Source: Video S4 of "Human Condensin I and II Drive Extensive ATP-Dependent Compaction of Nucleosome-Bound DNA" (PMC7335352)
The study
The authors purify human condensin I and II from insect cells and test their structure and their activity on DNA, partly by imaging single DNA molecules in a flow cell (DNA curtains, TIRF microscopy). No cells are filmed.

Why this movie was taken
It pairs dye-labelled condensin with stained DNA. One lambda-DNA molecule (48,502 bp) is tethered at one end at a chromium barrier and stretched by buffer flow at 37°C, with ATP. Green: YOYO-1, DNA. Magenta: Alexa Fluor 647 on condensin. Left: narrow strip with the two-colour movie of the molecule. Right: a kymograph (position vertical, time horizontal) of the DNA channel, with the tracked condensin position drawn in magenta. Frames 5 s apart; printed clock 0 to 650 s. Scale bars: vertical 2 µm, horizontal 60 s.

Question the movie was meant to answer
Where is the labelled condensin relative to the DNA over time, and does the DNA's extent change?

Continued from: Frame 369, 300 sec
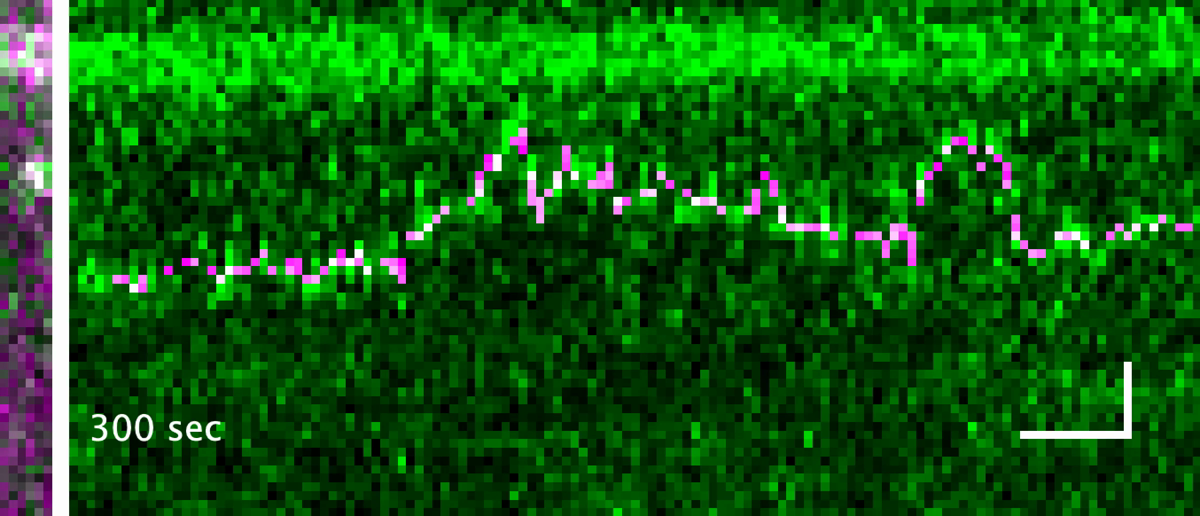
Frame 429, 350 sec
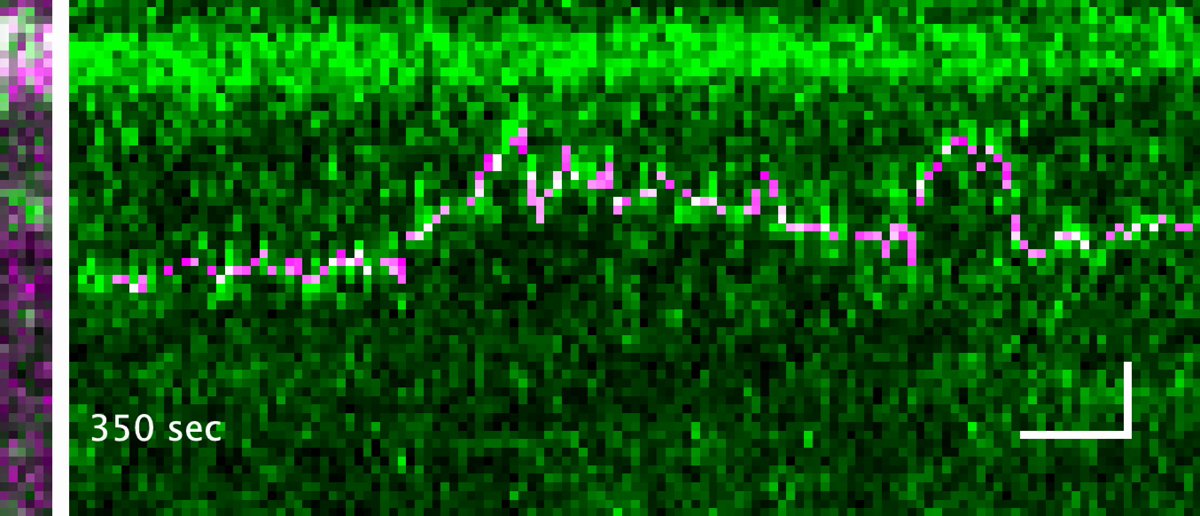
Condensin holds most of its compaction, but the DNA cluster now swings back and forth and drifts away from the barrier on balance. The cluster is a little over 3 µm out at 305 s, nearly 4 µm out from 315 to 330 s, back near 3 µm at 340 s, then roughly 4 µm or slightly more at 350 s. The drawn track shows the same sequence, and the swings of nearly 1 µm exceed most of the jitter before 190 s.

Small cycles of DNA gathering and slipping under flow would produce this, but so would thermal recoil of a shorter tether, whose gathered DNA also changes its tension and drag. The 340 s recovery is too brief to prove reeling.

YOYO-1 and Alexa 647 overlap clearly at 330 and 340 s, so condensin still rides with the DNA. The YOYO-1-rich patch at 350 s lacks distinct Alexa 647, which alone does not show release. About 1.5 µm of the original shortening remains, favouring partial slippage over complete loop loss.

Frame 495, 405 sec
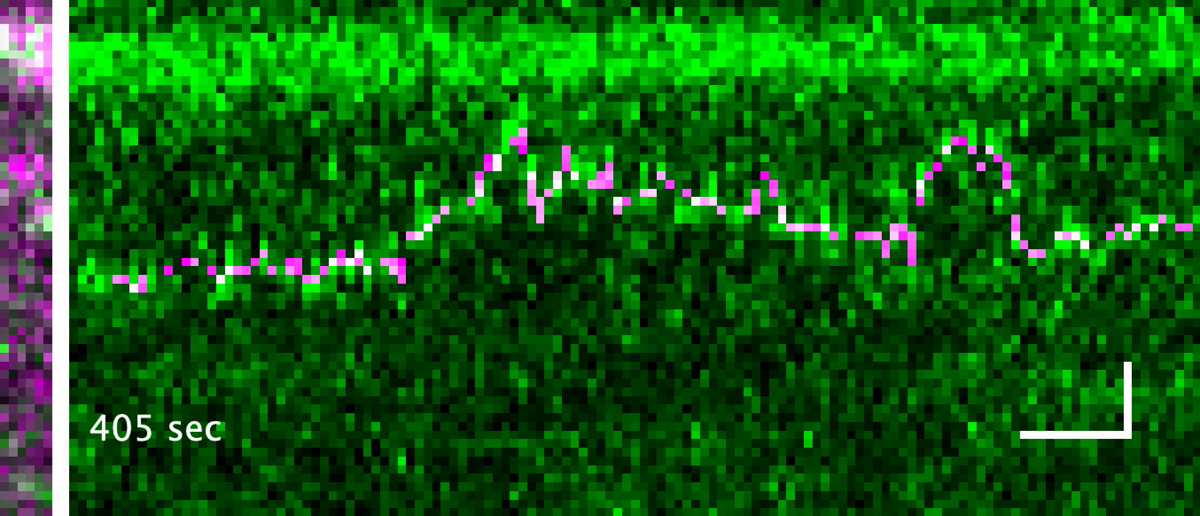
Condensin and its DNA cluster lose little more ground over this interval. The YOYO-1-rich cluster lies about 3.6 µm from the barrier at 365 s, is diffuse at 375 s, and sits just over 4 µm out from 385 s onward. YOYO-1 and Alexa 647 overlap clearly at 385 and 395 s, so condensin probably remains bound and about 1.5 µm of the original shortening is still held. A slow drift outward suits slight DNA slippage under flow, balanced or nearly balanced by reeling, though thermal motion could explain most of it.

At 400 and 405 s the signals partly separate: an Alexa 647 patch lies about 1 µm nearer the barrier, while the DNA cluster stays just over 4 µm out. The drawn track jumps barrier-ward for these two points, following the patch, so the jump is not evidence of compaction. At 400 s little Alexa 647 is left on the cluster, but at 405 s the cluster carries it as well as the patch. That favours a second condensin, or a passing or surface-stuck molecule, over the original complex sliding off its cluster.

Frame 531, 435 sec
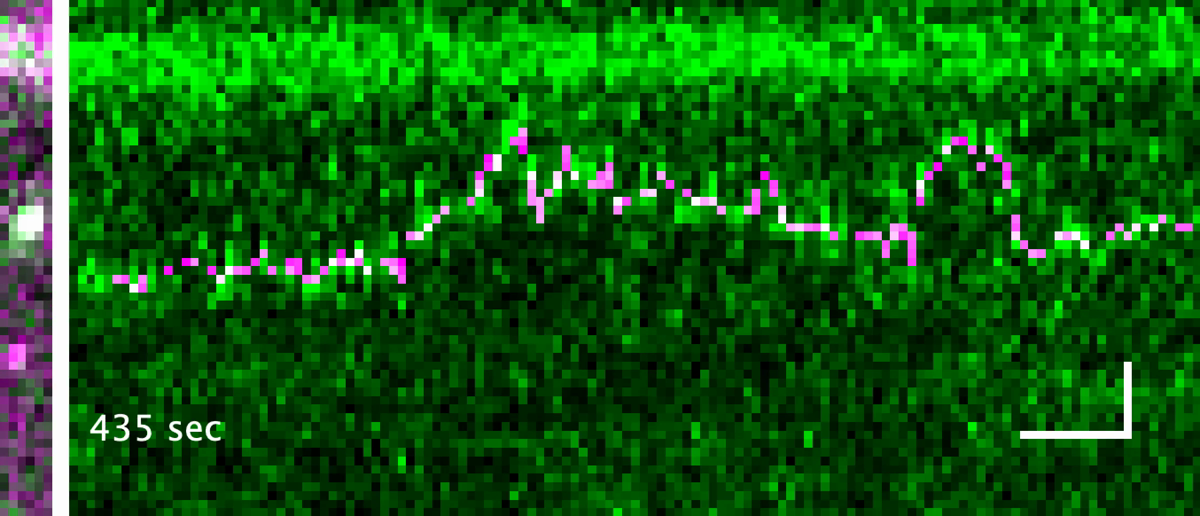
Condensin remains on the DNA cluster and holds much of its remaining compaction without gaining more. By 410 s the Alexa 647 patch nearer the barrier is gone and both signals overlap at the DNA cluster. That further weakens the idea that the original complex slid off, and suits a passing molecule or a short-lived second binding.

The cluster is hard to place at 415 and 425 s, visible at 420 s, and faint at 430 s. At 435 s it becomes compact and bright in both YOYO-1 and Alexa 647, about 4.5 µm out, near its 405 s level. Slightly more than 1 µm of the original shortening now remains.

The plateau suits a gripped loop, either static or with reeling balanced by slippage. The sudden brightness need not mean added DNA or condensin: the position barely changed, and the cluster may simply lie deeper in the TIRF layer. A lone Alexa 647 patch well downstream lacks matching YOYO-1, so binding there is unsupported.

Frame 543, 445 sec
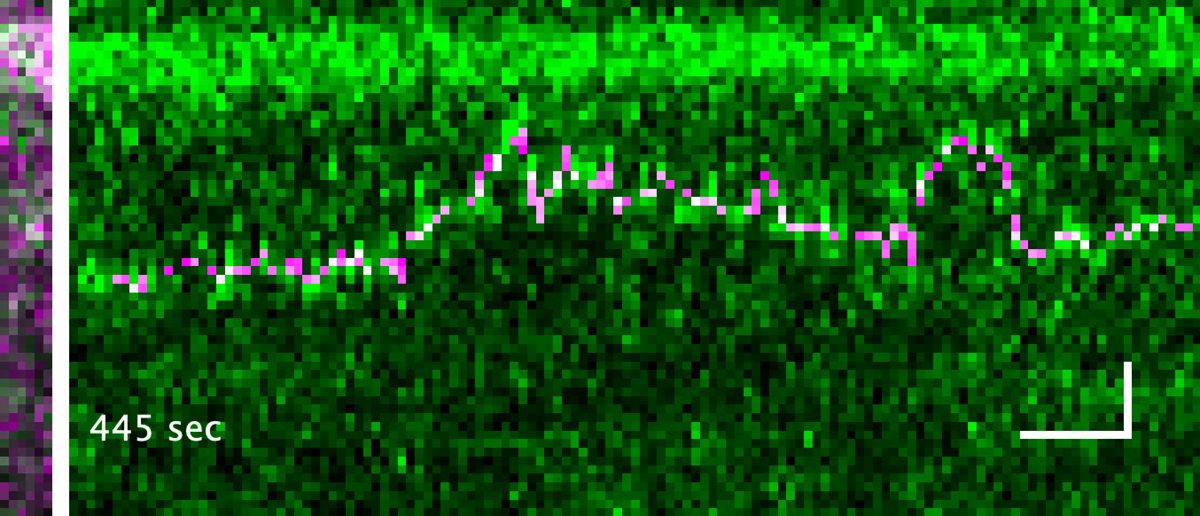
Condensin and its DNA cluster make no resolvable gain or loss of compaction over these 10 s. The compact joint spot of 435 s gives way at 440 s to a diffuse signal around the same level. By 445 s a smaller, weaker spot with both YOYO-1 and Alexa 647 returns about 0.3 µm farther out, nearly 5 µm from the barrier. That is only one or two pixels, within the usual jitter, and the drawn track is almost level here.

The fast loss of brightness supports reading the 435 s flare as the cluster lying briefly deeper in the TIRF layer, not as added DNA or condensin. The lone Alexa 647 patch downstream is also gone by 440 s, so it was probably noise or a passing molecule.

About 1 µm of the original shortening remains. Condensin probably still grips a reduced loop, whether static or with reeling and slippage in balance; a slow outward slip is possible but not established.

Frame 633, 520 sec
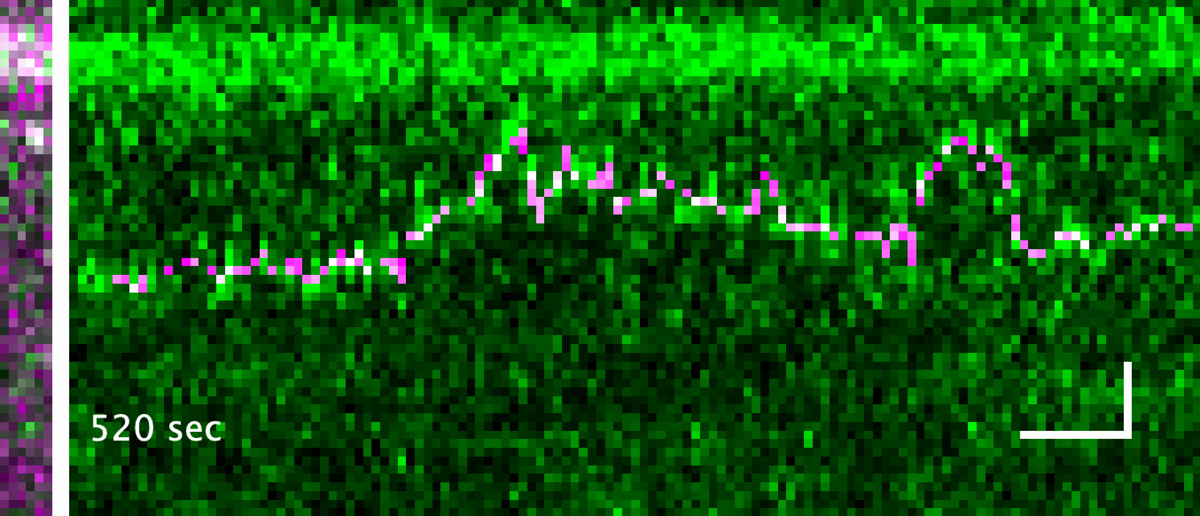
Condensin and its DNA cluster make a second, faster run toward the barrier, so the plateau did not mean the enzyme was spent. The drawn track stays near 5 µm out until about 480 s and dips outward by about half a micrometre at 485 s. At 490 s a compact spot, bright in both YOYO-1 and Alexa 647, is already about 3.5 µm out, so the run opens with a step of at least 1 µm in 5 s. The signal is weaker and mainly Alexa 647 at 495 s, about 2.5 µm out with YOYO-1 by 505 s, and a compact two-dye spot at 2.2 µm by 520 s, with no comparable DNA cluster downstream.

The run exceeds the usual jitter and suits renewed reeling after slippage: 2-3 µm in the 20 s from 485 s is about 300-400 bp/s at full stretch, with a faster opening step. Elastic recoil or a flow drop could contribute to the abrupt start. The cluster then hardly advances from 510 s, not far from where the first run ended, perhaps limited by tension or available slack.

The bright two-dye spot at 470 to 485 s lies up to 1 µm nearer the barrier than the drawn track. It carries both dyes and leads into the 490 s position, so it may be the complex itself, with the approach beginning before the track shows it; a passing complex is not excluded.

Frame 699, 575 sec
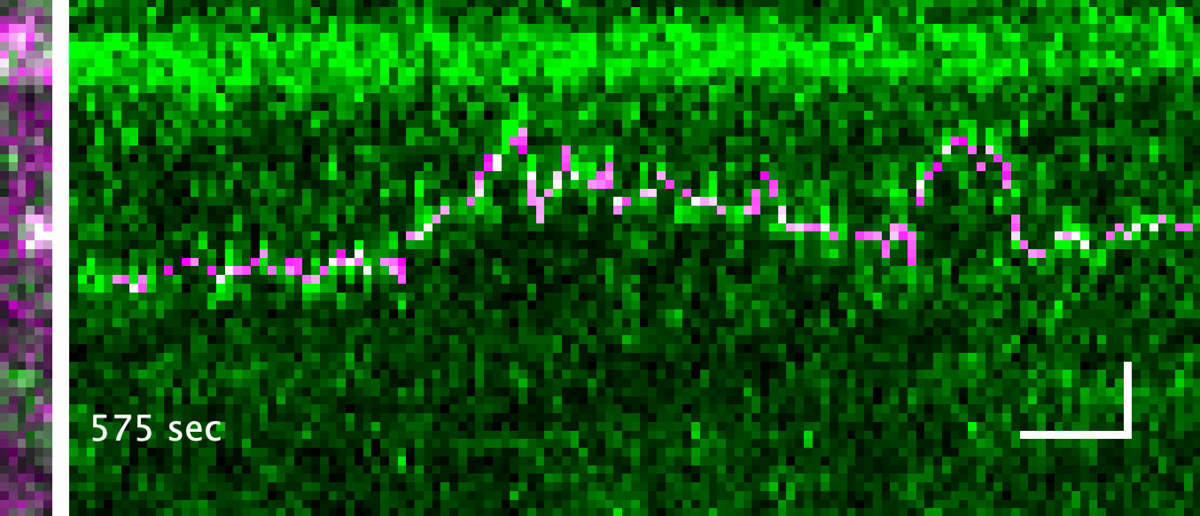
Condensin loses its second round of compaction in an abrupt slip. The compact spot carrying both YOYO-1 and Alexa 647 is still about 2.3 µm from the barrier at 530 s and turns fainter at 535 s. Weak YOYO-1 remains near 2.5 µm at 540 s, when one Alexa 647 patch already lies near 5 µm. By 545 s the DNA cluster stands out about 5 µm away. More than 2 µm of shortening, at least 6 kb if fully stretched, is lost within 5-10 s.

Like the 260-270 s release, this suits a loop pulled out through a weakened grip under flow drag. Alexa 647 is weak at the cluster from 545 to 555 s but bright on it again by 565 s, so continued attachment is likely, though rebinding is not excluded. A flow fluctuation or a surface contact letting go remains possible.

At 560 s a compact two-dye spot appears about 3.5 µm out, after an Alexa 647 patch nearer the barrier at 555 s, then the signal is back at 5 µm by 565 s. The drawn track ignores it; a brief recoil or re-reeling that failed, or a passing complex, would look the same.

The cluster then settles near its pre-run plateau, bright in both dyes at about 4.8 µm at 575 s. About 1 µm of the original shortening therefore survives, perhaps a more firmly held portion.

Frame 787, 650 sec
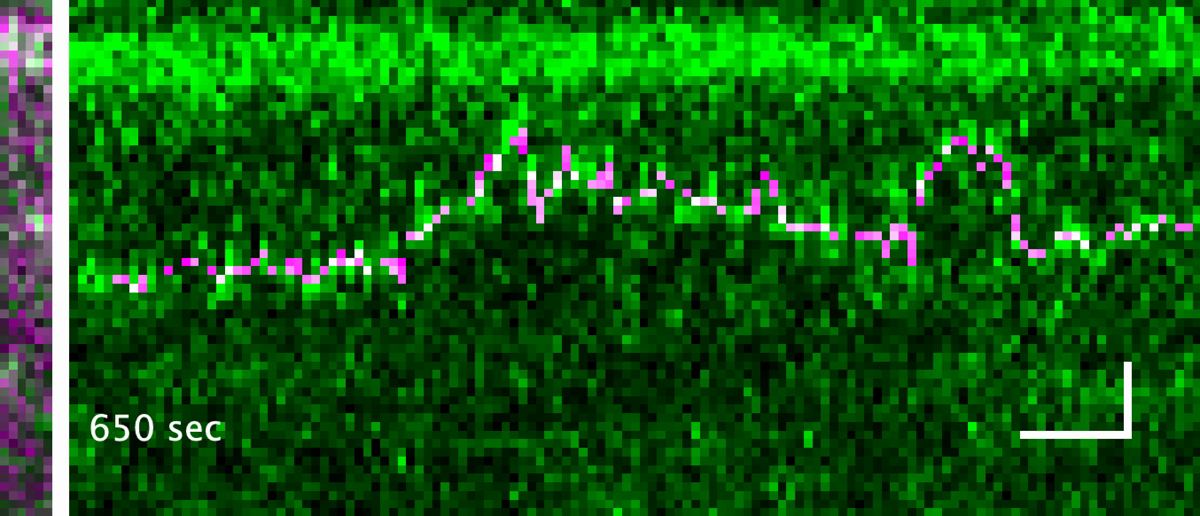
Condensin and its DNA cluster end the record on a plateau, with no third fast run. The spot is bright in both YOYO-1 and Alexa 647 at 585 s, a little under 5 µm from the barrier, and lost at 600 s. It returns with Alexa 647 at 605 s, is compact and bright in both dyes at 615 s, and carries both again at 640 and 650 s, about 4.6-4.8 µm out. Alexa 647 at the cluster is on average as strong as earlier in the movie, so condensin very probably stays bound to the end, and the dropouts fit tether motion and noise better than bleaching or release.

Since its low point near 550-560 s, the track has crept roughly 0.7 µm barrier-ward, too little to prove slow reeling over thermal motion.

Over the whole movie, condensin moves with the DNA through two gathering runs and two abrupt partial slips, leaving about 1 µm of net shortening. That suits a motor whose reeling competes with flow drag and a grip that sometimes fails. A single molecule without a no-ATP control cannot exclude flow changes.

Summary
Condensin is a ring-like SMC ATPase that, in other work, uses ATP cycles to reel DNA into loops. Here one lambda-DNA molecule is held at the barrier while flow opposes shortening. Condensin, probably condensin II, sits on a DNA cluster marked by both YOYO-1 and Alexa 647.

Until about 190 s the pair holds station, nearly 6 µm from the barrier. It then approaches, with a step near 195 s and a run to about 2 µm by 260 s. At 260-270 s it slips abruptly outward, partly rebounds, and drifts back to nearly 5 µm by 480 s. A second, faster run, opening with a step at 490 s, reaches about 2.2 µm by 520 s. Another slip, at 540-545 s, returns it to about 5 µm, and the record ends near 4.6 µm.

This suits a motor whose reeling competes with flow drag and whose grip sometimes fails without full release. Flow changes and elastic recoil remain possible contributors.

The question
The movie answers this partly. Labelled condensin usually lies on a compact DNA cluster when both signals are clear: at 250 s near the barrier, at 435 s on the plateau, at 520 and 575 s on either side of the second slip, and at 615 and 640 s near the end. Brief Alexa 647 patches away from the DNA cluster, as at 400-405 s, are exceptions. The pair moves together through both approaches and returns.

The DNA's extent very probably shortens and partly recovers, because no comparable cluster stays downstream. About 1 µm of shortening remains at the end, with Alexa 647 still on the cluster. The DNA between barrier and cluster, and any tail beyond, is too faint to follow, so extent is inferred from the cluster. The cluster's YOYO-1 brightness stays roughly level throughout, so it does not independently show gathered DNA; in the study's unlabelled movie, probably of condensin II, the cluster brightens many-fold as it nears the tether. ATP dependence is untested here.

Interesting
1. Both runs end about 2 µm from the barrier, despite different speeds (about 160 and 300-400 bp/s at full stretch). The first is still advancing when it slips; the second holds there for some 25 s. Rising tension (other work puts condensin's stall near 0.5 pN, PMC10132971), exhausted slack or the barrier could set a limit. Confidence is low with two runs. Varying the flow or tether length would separate these.

2. Neither slip returns the cluster to its starting level, and the plateaus before the second run and after its slip agree within about 0.1 µm, near 4.7 µm. The remaining 1 µm is several times the 0.2 µm jitter. Part of the gathered DNA may be held by a second, stronger contact, such as the kleisin "safety belt" described for yeast condensin (PMC5651216), so that only one side of a loop slips. Confidence is moderate for the partial return, low for its cause. Condensin with mutated DNA-anchoring sites, or measured force pulses, would test it.

3. Condensin rides a cluster for about 190 s before net shortening; other work also reports a pause between binding and movement (discussed in PMC5709735). The cluster starts only 6 µm out on DNA about 16 µm long, so DNA may already be gathered, or an unseen tail may extend beyond. The delay could be idling or balanced slippage. Confidence is moderate for the delay, low for its cause. End-labelling the DNA and adding ATP after binding would help.

